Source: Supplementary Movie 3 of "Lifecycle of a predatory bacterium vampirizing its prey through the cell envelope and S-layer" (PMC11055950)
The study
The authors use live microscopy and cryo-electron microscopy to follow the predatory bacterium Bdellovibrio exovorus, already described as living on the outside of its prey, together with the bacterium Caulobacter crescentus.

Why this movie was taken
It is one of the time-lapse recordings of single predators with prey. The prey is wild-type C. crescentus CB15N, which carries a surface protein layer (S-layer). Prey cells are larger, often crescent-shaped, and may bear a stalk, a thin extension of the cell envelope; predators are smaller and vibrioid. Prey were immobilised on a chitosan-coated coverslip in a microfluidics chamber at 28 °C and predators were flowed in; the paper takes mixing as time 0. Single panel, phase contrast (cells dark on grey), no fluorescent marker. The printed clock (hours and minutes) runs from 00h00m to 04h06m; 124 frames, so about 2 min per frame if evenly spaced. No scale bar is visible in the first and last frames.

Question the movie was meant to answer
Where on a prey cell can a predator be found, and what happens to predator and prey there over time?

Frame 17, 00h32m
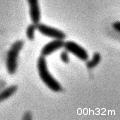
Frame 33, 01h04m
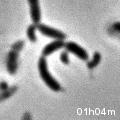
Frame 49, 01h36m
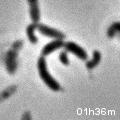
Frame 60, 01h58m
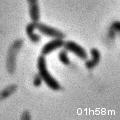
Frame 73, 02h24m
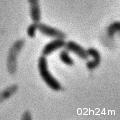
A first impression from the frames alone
A predator completes its whole external cycle anchored on the prey stalk. Seen: one end of the predator stays on the stalk from about 00h16m. It lengthens, curls into a ring, notches, loses its outer half by 02h58m, and the last daughter still sits on the stalk at 03h00m before leaving by 03h02m. A bright gap separates the anchored end from the body, and the free end meets the pole only at about 02h22m, after much of the growth. Established: the Caulobacter stalk is an envelope extension without ordinary cytoplasm, and crossbands limit exchange with the body. Inference: either food can be drawn through the stalk (periplasm, breached crossbands), or a thin unresolved contact reaches the body. Growth on a site with no cytoplasm beneath it is the movie's most unexpected biology.

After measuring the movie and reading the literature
A predator bacterium grows on its prey's stalk
In one movie, one small predatory bacterium stays fixed near the base of a prey cell's thin stalk for nearly three hours, grows almost twofold, divides and leaves; the authors made the movie to show this, and the image cannot tell whether it feeds through the stalk or through the prey pole next to it.

The tests that would decide how this predator feeds cannot be run on this movie: it has no depth, no crossband label, and two predators on one prey. The one test that could be run, the gap between predator and prey pole, came out against the first reading. Between frames 9 and 61 the gap is 3-4 px and as grey as the stalk, and a second predator beside the prey body shows the same gap. A reviewer raised the same doubt about the authors' first stalk example.

What is seen, in one cell of one movie, is clear. A Bdellovibrio exovorus cell arrives between frames 3 and 4 at the stalked end of a Caulobacter cell and is gone by frame 92, leaving a bare stalk. Its anchored end moves by about half a pixel. The lobe is centred at 0.30 of stalk length, not midway. The predator grows about 1.8-fold in area at five of six thresholds, and 60% of that gain comes before the free end touches the pole. The outer part leaves first and the anchored part last, the order the paper draws for ordinary predators. So the anchored end is very probably the feeding end. Whether two or three daughters leave is not settled.

What is untested is where the junction lies and how food reaches it. The stalk is described as free of cytoplasm and divided by crossbands, so growth far along a stalk would be surprising. Here the anchor is near the base, where a 165 nm junction could reach the boundary with the body. The end prey's stalk side starts to fade first, at frame 42 against 51 and 56 inward. But all three parts reach half loss together at frames 65-67, and three other prey regions in the field had lost 58-96% of their total fall by then. The second predator stays until frame 116. Fading therefore does not show feeding through the stalk. In favour of stalk contact, the gap widens late and is never closed at the anchor before the free end arrives.

The finding belongs to the authors: it is the movie's title, is stated in the text, and is shown for this cell in Supp. Fig. 1d and a second cell in 1e. Neither of the two other movies shows a clear stalk case in sampled frames. Ten searches found no other paper on it. Left as new are a few measurements and an open question.

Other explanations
(1) True stalk-only junction, with food crossing from the body through the stalk periplasm. For: lobe centred on the stalk, late widening of the gap, the authors' label, and the second example in Supp. Fig. 1e. Against: the gap test does not separate it from body contact; the stalk is described as without cytoplasm and its crossbands as barriers, though they are irregularly spaced and a proximal junction might cross none. About 0.2.
(2) Junction strictly on the pole, with the lobe only lying over the stalk. For: gap at the resolution limit; a reviewer saw contact with both stalk and body in the first stalk example. Against: a residual grey gap throughout, never closing to cell darkness at the anchor before free-end contact. About 0.12.
(3) Feeding through the free end after contact with the pole. Against: 60% of growth comes before contact; the remaining 40% could in principle be helped by it. About 0.02.
(4) Drift, focus or threshold artefact. Against: checks. About 0.01.

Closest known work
Nearest: PMC11055950 (source; opened by keyword), same cell and same claim, plus a second cell. Left over after it are only measurements (anchor at 0.30 of the stalk, 60% of growth before free-end contact, gap equal to a body-side predator) and an open question about food route. PMC6373972 (opened by keyword): the stalk lacks cytoplasm and has crossbands at irregular intervals; no predator. PMC5590869 (opened by keyword): stalk periplasm and outer membrane resemble those of the body, crossbands block macromolecular exchange; no predator. PMC10294633 (opened by keyword): division of B. bacteriovorus inside prey; no stalk. PMC3189940 (title and abstract opening only): Micavibrio feeds externally; no stalk in the part seen. Schlimpert et al. 2012 is known only as cited in checks. Ten searches found no other stalk-feeding paper.

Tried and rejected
Gap profile as proof of stalk-only contact: rejected, the body-side predator gives the same gap. Prey fading as proof of stalk feeding: rejected, other prey fade in the same period and a second predator shares the prey. Two prey ROIs in a check ('middle prey', 'upper right chain') gave negative or near-zero darkness, so they missed the cells and are not used. Daughter count: two or three, not settled. Skeleton length: too noisy. Tests needed but not possible here: three-dimensional imaging of the junction, crossband label, single predator per prey, stalkless prey.

